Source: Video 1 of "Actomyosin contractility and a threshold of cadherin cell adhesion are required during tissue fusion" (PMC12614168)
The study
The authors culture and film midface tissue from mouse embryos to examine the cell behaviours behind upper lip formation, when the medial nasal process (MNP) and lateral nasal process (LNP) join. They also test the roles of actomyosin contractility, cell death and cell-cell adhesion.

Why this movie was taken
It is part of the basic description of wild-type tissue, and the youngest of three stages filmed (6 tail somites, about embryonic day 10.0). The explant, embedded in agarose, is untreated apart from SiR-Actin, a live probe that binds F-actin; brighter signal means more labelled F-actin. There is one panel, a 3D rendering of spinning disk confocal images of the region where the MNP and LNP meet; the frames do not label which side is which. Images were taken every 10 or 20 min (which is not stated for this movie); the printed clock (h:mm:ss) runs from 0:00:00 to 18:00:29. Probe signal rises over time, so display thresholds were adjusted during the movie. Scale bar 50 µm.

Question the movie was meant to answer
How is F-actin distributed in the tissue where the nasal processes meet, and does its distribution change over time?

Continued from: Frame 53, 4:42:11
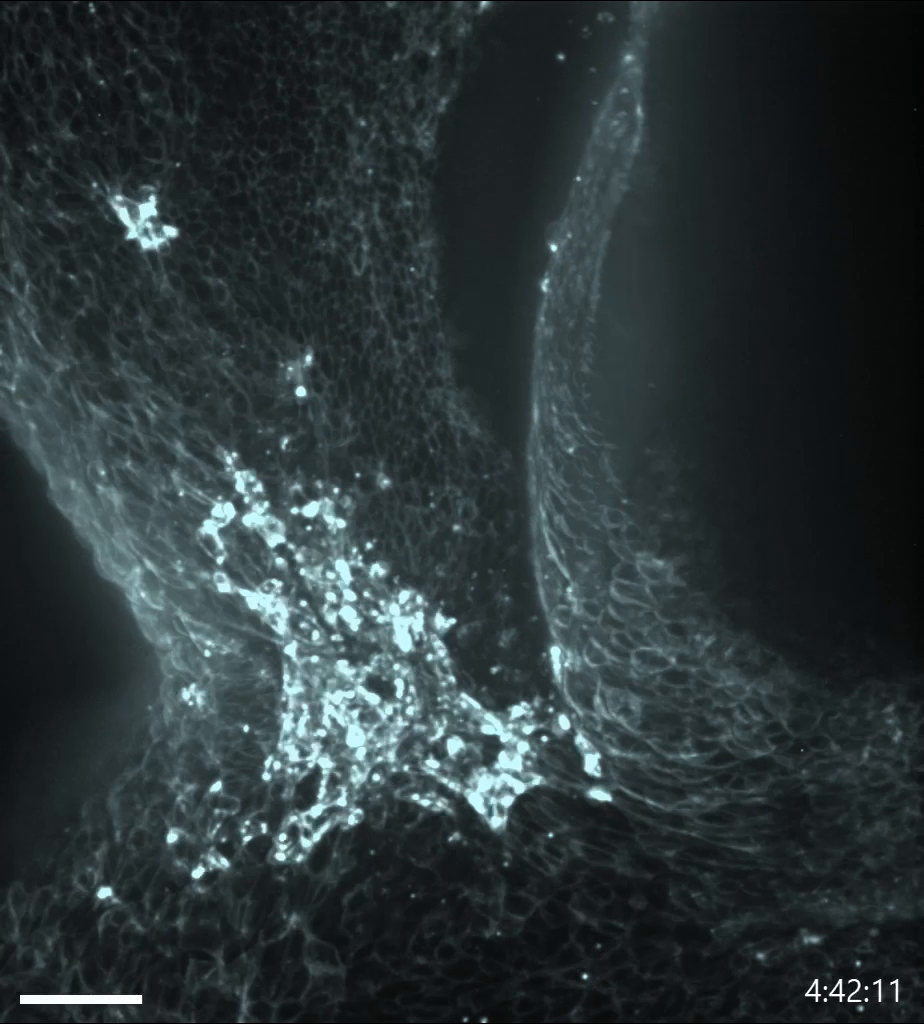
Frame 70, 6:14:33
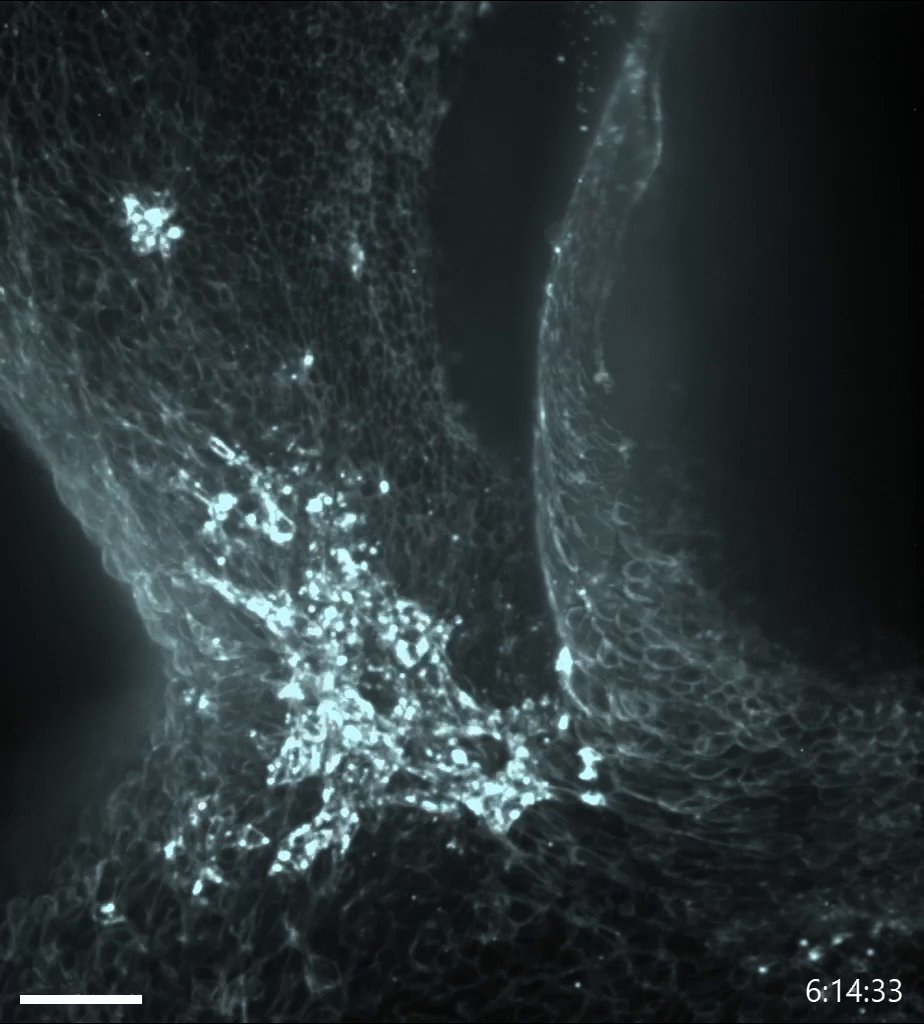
The junction cells stay beaded and tethered rather than clearing or compacting, so the earlier fragmentation was not the start of rapid removal. Dying fragments held or engulfed by neighbours would look like this, as would living cells that keep blebbing. The lower opening persists, with a round body along its rim. The central opening becomes distinct by about 5:14 and stays open through 6:14, with thin strands and beads crossing beside it, so its neighbours hold it open for about an hour. The trailing strand's loop closes into a beaded mass joined to the core by a narrow neck, probably through contraction or cell rearrangement. The smooth flank away from the lined edge turns ragged, so any rim tension there was not sustained.

The satellite group loosens from the core, and one of its cells becomes an elongated loop pointing outward. The distant star-shaped cell rounds into a packed granular mass by about 5:41, favouring death or debris uptake over migration; a new actin-bright body appears nearer the gap at about that time.

Along the outer free margin, cells bulge into a scalloped outline. The far end of the lined process changes shape, and the gap between the processes widens by about 5 µm instead of zippering.

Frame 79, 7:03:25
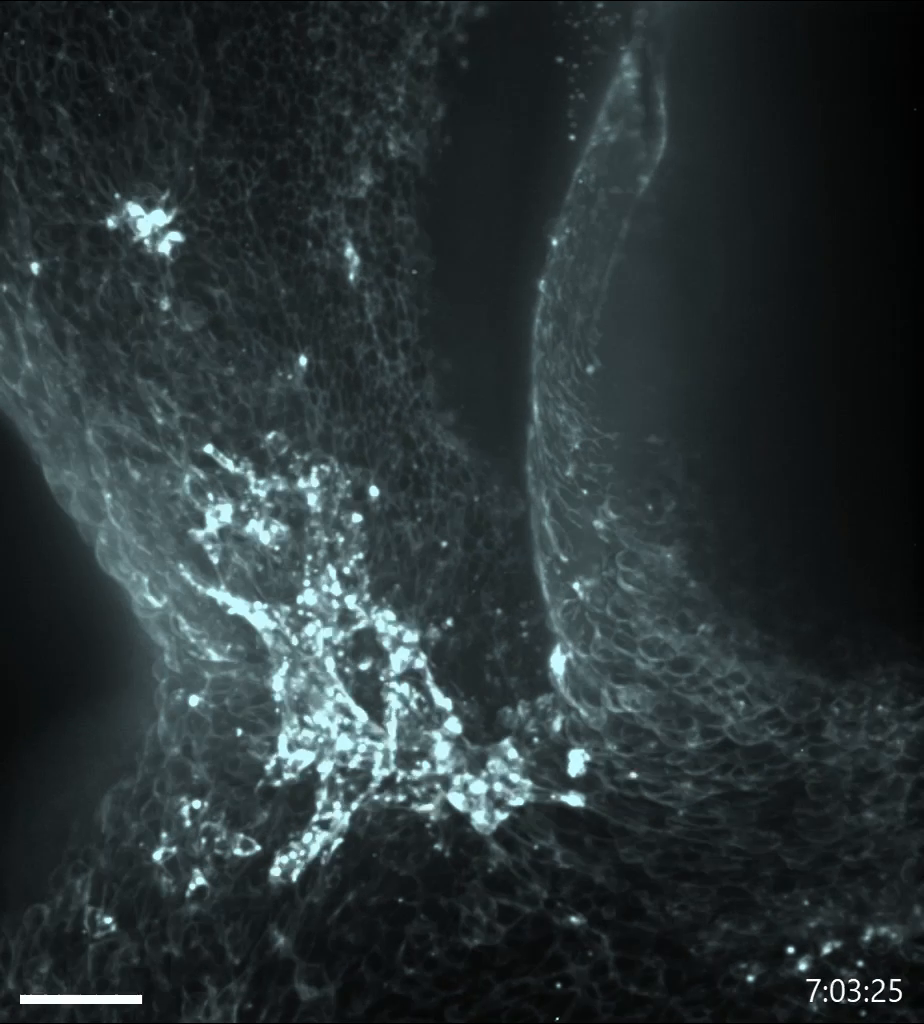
The junction cells open their network further, pulling its beaded middle into strands as the central opening enlarges from about 6:41 through 7:03. Actin-rich cells line its flanks and a narrow column crosses it, which fits cells contracting or rearranging while still attached.

Contacts on the gap-facing side do not hold. A smooth strand curving toward the base of the lined edge is clear from about 6:30 to 6:47, then shortens into a blunt arm, as if it had let go. The lower opening thereby loses its upper rim, and the actin-rich border at the base of the gap drops back by about 15 µm: the lobe becomes a compact beaded mass below a notch facing the gap, with only faintly actin-labelled round cells across the former bridge. Retraction, shedding or sinking of the rim cells could all explain this.

The neck to the trailing mass broadens, while the satellite loops break into beads. The distant granular cell extends short processes again, so my lean toward death was too strong; a living phagocyte remains plausible. The processes still show no zippering.

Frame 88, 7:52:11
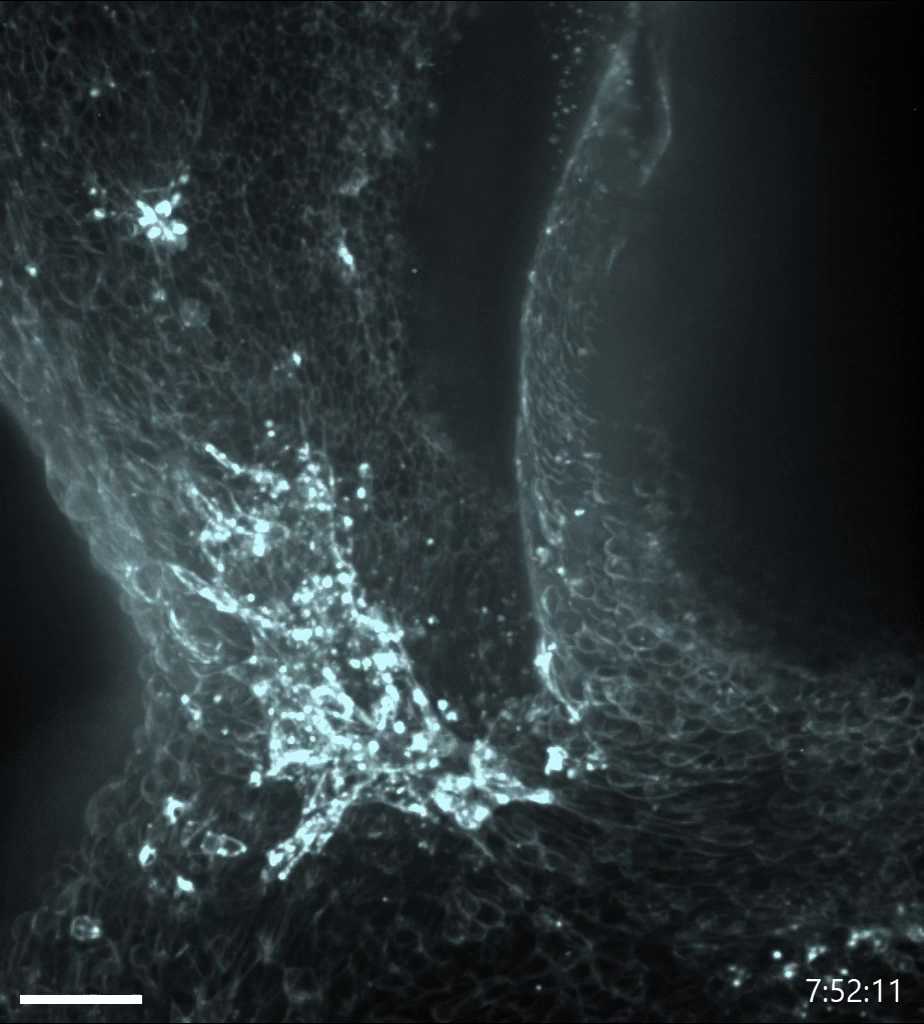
The junction cells re-cover the space they had opened, another turn of the gather-and-release cycle rather than progressive compaction. From about 7:14, beads and short, thick cells move into the central opening, and by 7:46 little of it remains. Local crawling or contraction probably does this, though bodies sliding over the space at another depth would look similar.

Bridging strands reform as it fills. Beaded strands become a smooth arch between the trailing mass and the lower lobe, and a thin column of beads links the satellite group to the core along the gap-facing flank. The lobe's tip tapers toward the base of the lined edge and joins a previously near-separate body, so contacts on this side are renewed as well as lost. The actin mass at that base lengthens into a strand from about 7:46, and a nearby body splits up.

The distant granular cell gathers into a rosette of rounded lobes, leaving fragments beside it; phagocyte or dying cell remains unresolved. Both processes shift the same way, but the free margin of the opposite process retreats faster, so the gap between them widens from about 50 to 56 µm, the reverse of zippering.

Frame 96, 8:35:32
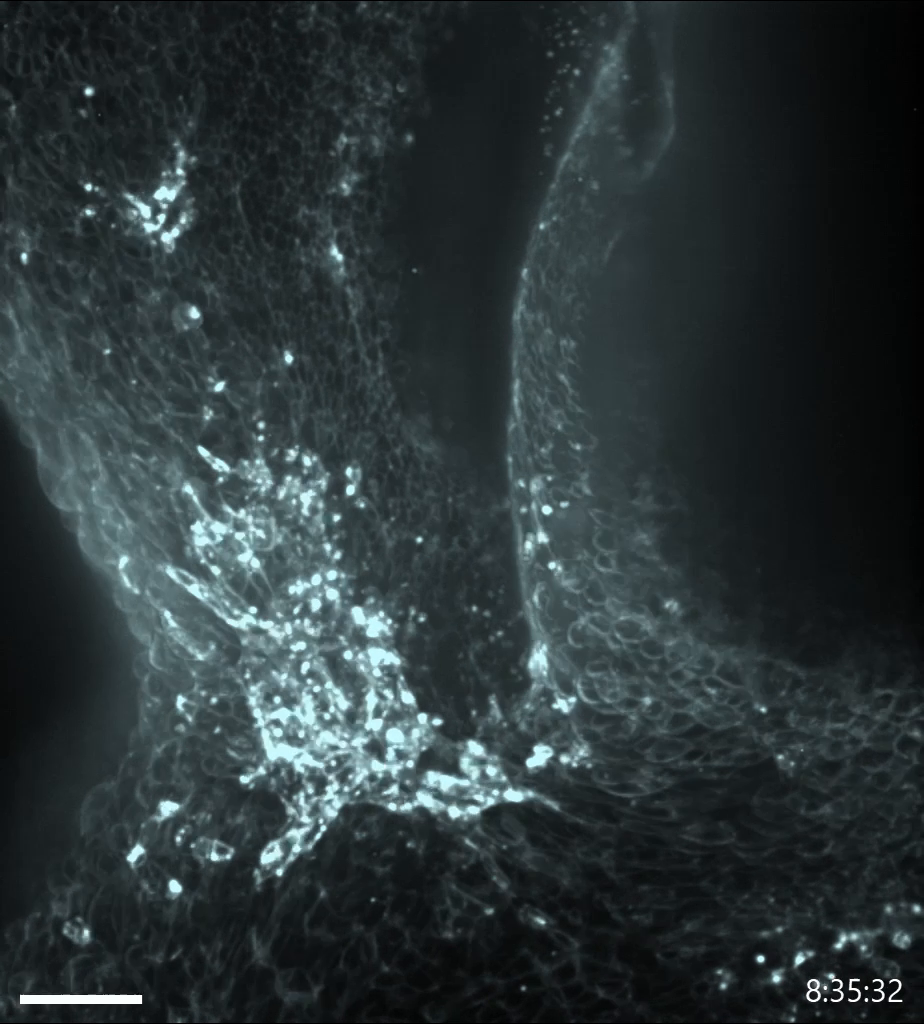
The junction cells keep swapping contacts without compacting further. On the gap-facing side, the thin column linking the satellite group to the core loses its straight outline by about 8:13 and becomes scattered beads, so that renewed bridge was brief. The lower lobe keeps its link along the underside: after about 8:19 its wedge flattens into a bar continuous with the arch, with a dark notch above. Cells pulling along the arch could do this, as could lobe cells spreading or tilting.

Along the lined edge, several round actin-rich bodies become prominent from about 8:13. Cells rounding up, extruding or taking up debris are all possible. The strand at its base meanwhile shortens to a compact mass with a separate body beyond, probably by retraction or breakage.

The distant rosette spreads into branched arms by 8:19, which again favours a motile, perhaps phagocytic cell over simple death. Below it, a faint round cell gains an actin-bright spot, possibly engulfed debris. The free margin of the opposite process keeps retreating, and the gap widens by about 5 µm, to 61 µm; its edges are parting or tilting away, not zippering.

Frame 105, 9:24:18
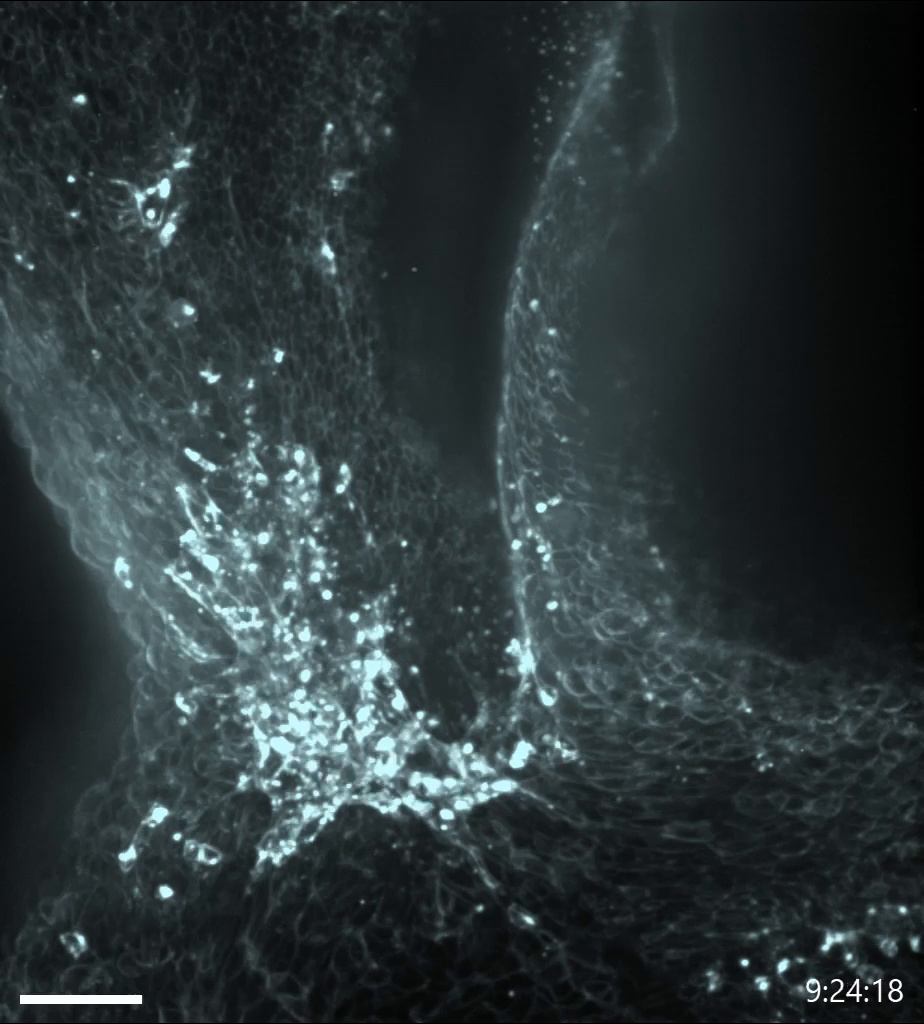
The junction cells thin out at the cluster's upper end while its lower core stays crowded and attached, so actin-rich material is being redistributed or lost unevenly. Toward the satellite group, clumps separate into scattered beads with elongated, faint cells visible between them, most clearly from about 9:02. Fragments may be shed or engulfed there, or cells may move deeper or toward the core; no directed stream is visible.

The bar reaching toward the lined edge holds but becomes more beaded, and a fine strand from its underside to an outlying cell is clearer by 9:24. That fits a cell process or stretched contact, but does not prove tension. At the base of the lined edge, the once-separate body becomes teardrop-shaped and tethered to the actin mass, so that contact was renewed.

The distant branched cell draws in some arms and forms a rim around a dark space, as a phagocyte enclosing debris might, though a dying cell could vacuolate similarly. The gap between the processes widens again, from about 61 to 65 µm, so contacts at the base are being renewed while the free edges above move apart.

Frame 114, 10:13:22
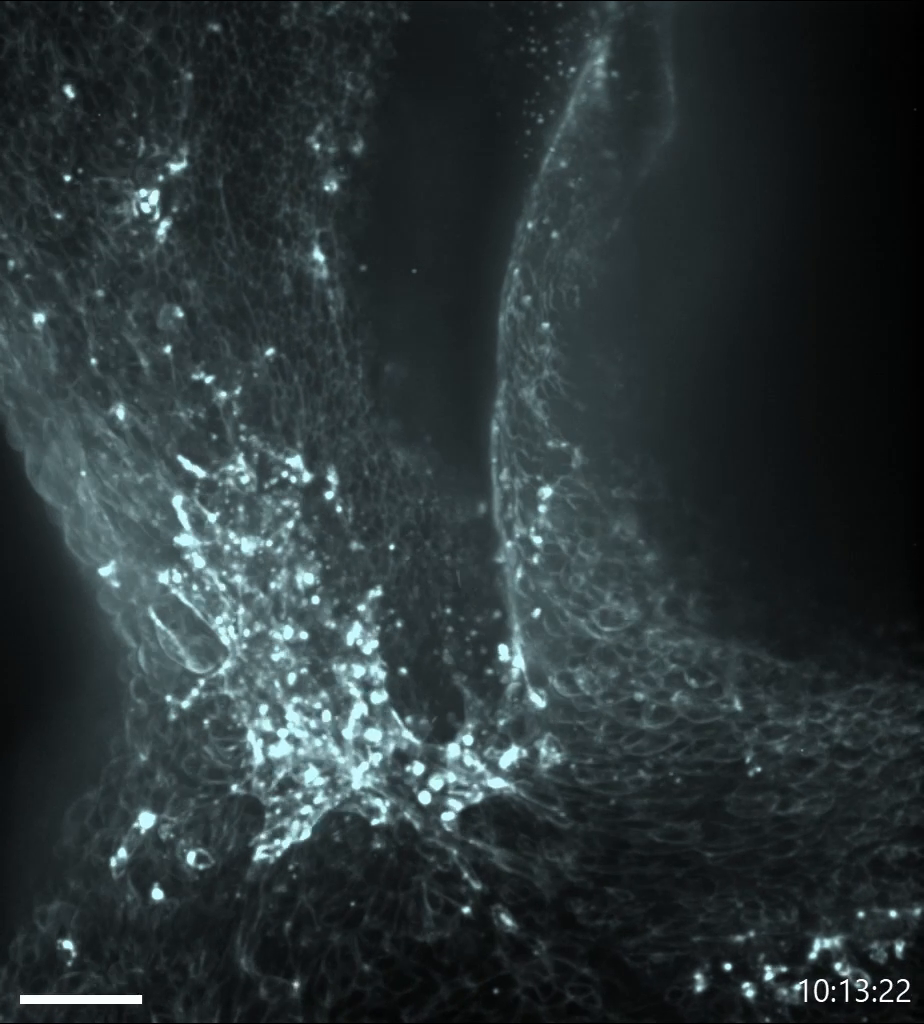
The junction cells are pulling their core into strands again, and the bar reaching toward the lined edge does not stay intact. From about 9:40 it breaks into large round actin-rich bodies, and by 10:13 only thin strands link its lobe to the core. Its cells may be rounding up, fragmenting or being engulfed as contacts between them weaken. Yet the lobe stays put, and finer fibres fan out beneath it, so the surrounding tissue remains connected to the cluster. If the bar carried tension, that load was brief or shared with these fibres.

On the outer flank, a curved strand becomes one side of an actin-rimmed oval around a faintly labelled interior by about 9:57. A large swelling cell or neighbours arranged around a pocket would both fit.

The distant branched cell loses its rim and dark space and draws into a compact group of round bodies, so enclosure of debris gains no support. The teardrop-shaped body stays tethered at the base of the lined edge. Both processes drift together without zippering.

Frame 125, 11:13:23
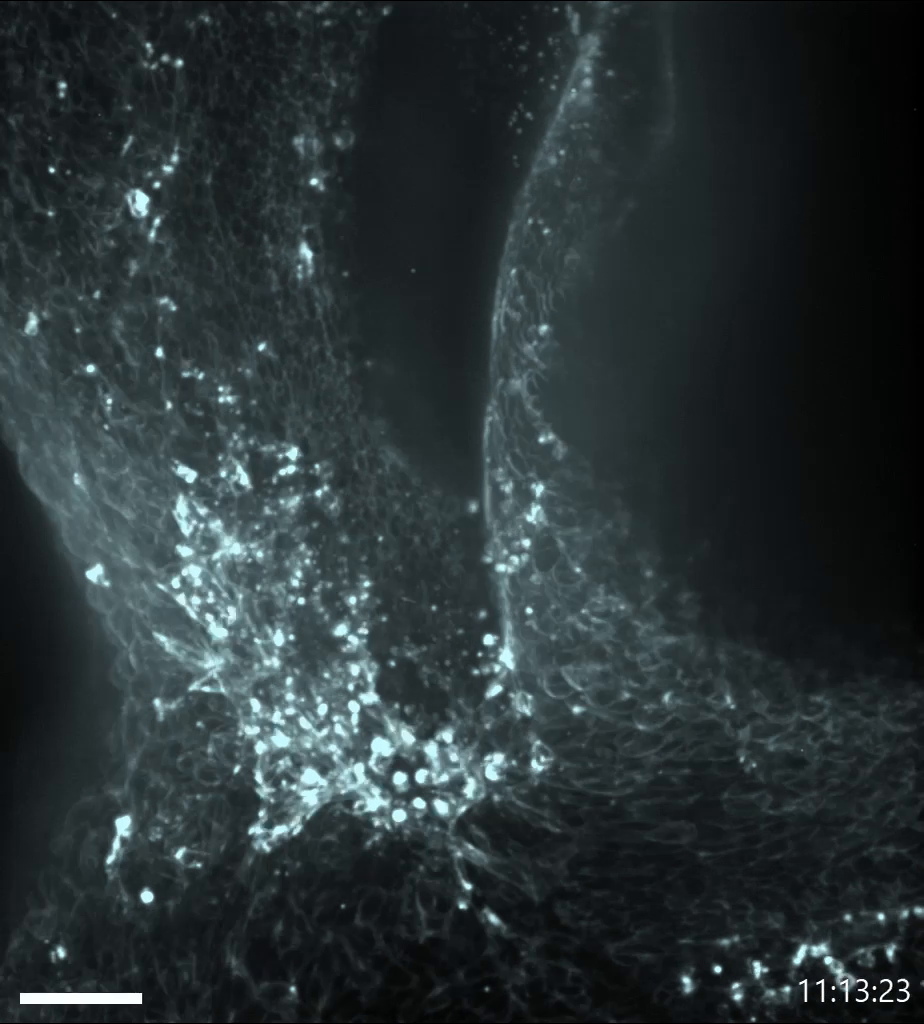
The junction cells close the weak link between lobe and core, so the break at 10:13 was another reversible loss of contact. From about 10:35 rounded, actin-rich bodies crowd into the stretch spanned only by strands, and by 11:13 lobe and core are continuous. Several bodies in the lobe persist for most of the hour, about 6 µm wide and filled with signal rather than just rimmed by it. That fits apoptotic fragments or extruding cells, perhaps held by neighbours, better than mitotic rounding, though no death marker confirms it. Higher up, the core thins around a reopening space and its gap-facing column breaks into smaller beads.

On the outer flank, the actin-rimmed oval collapses by about 10:40 into pointed strands converging on the cluster. A pocket squeezed shut by neighbours or a shrinking cell would both fit.

The distant cell tightens into a compact body with a small dark centre, so debris enclosure remains possible. Both processes drift together without zippering.

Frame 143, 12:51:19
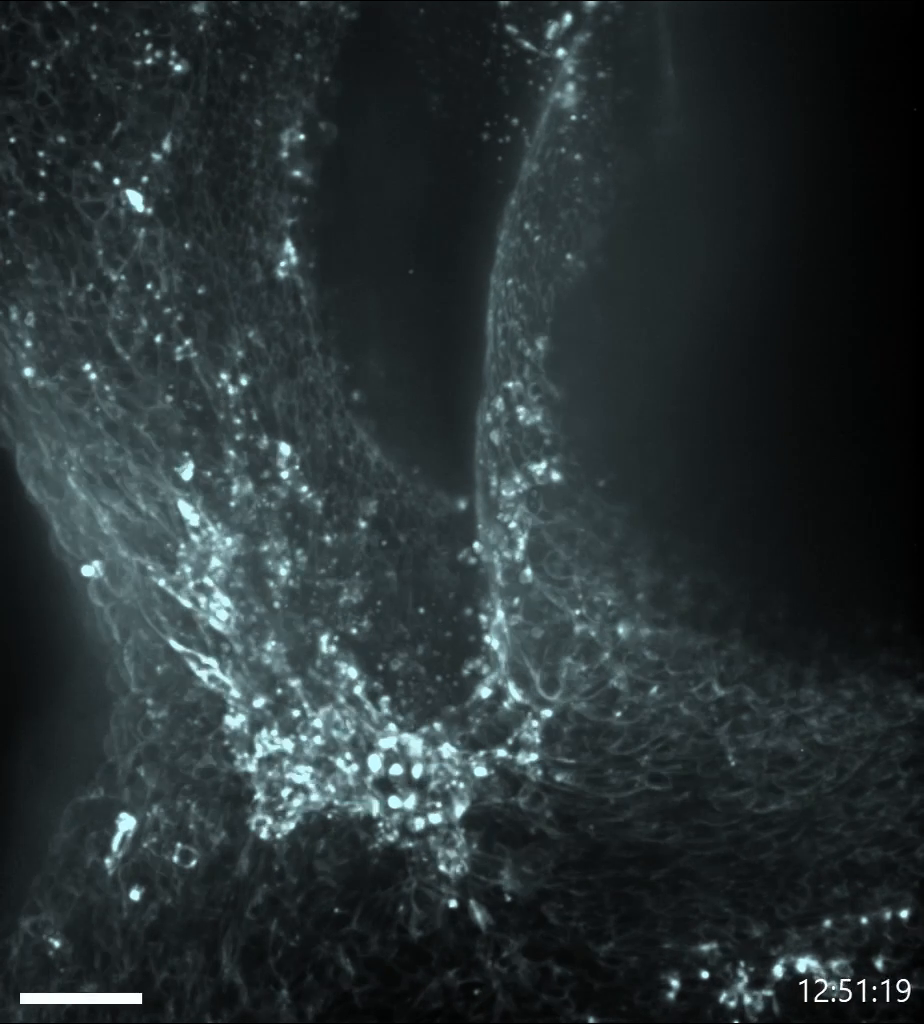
The junction cells now concentrate their actin at the base, where the processes meet, as the upper core empties. From about 12:02 the upper core's bodies shrink into faint specks, while lobe and core stay joined in a dense band. The band keeps its brightness, so dimming of the whole field is unlikely to explain the loss. Debris clearance, shedding or cells sinking deeper could. Several round bodies in the lobe persist throughout, again favouring retained fragments or extruding cells over mitosis.

The lobe also strengthens its links to the lined edge. From about 12:02, curved strands extend from the edge's base and, with neighbouring beads, surround a dark pocket beside the lobe, probably stretched cells renewing contact. The fibres beneath thicken into a beaded outgrowth. On the outer flank, the converging strands draw out into long, parallel, actin-rimmed cells aimed at the band, consistent with pulling or intercalation.

More round bodies gather inside the lined edge. The distant cell loses its dark centre, giving debris enclosure no further support. The free margin of the opposite process retreats again and the gap above widens by roughly 9 µm, to about 75 µm, so stronger contact at the base goes with more separation above, not zippering. Growth that splays the processes or a turn of the opposite process could both do this.

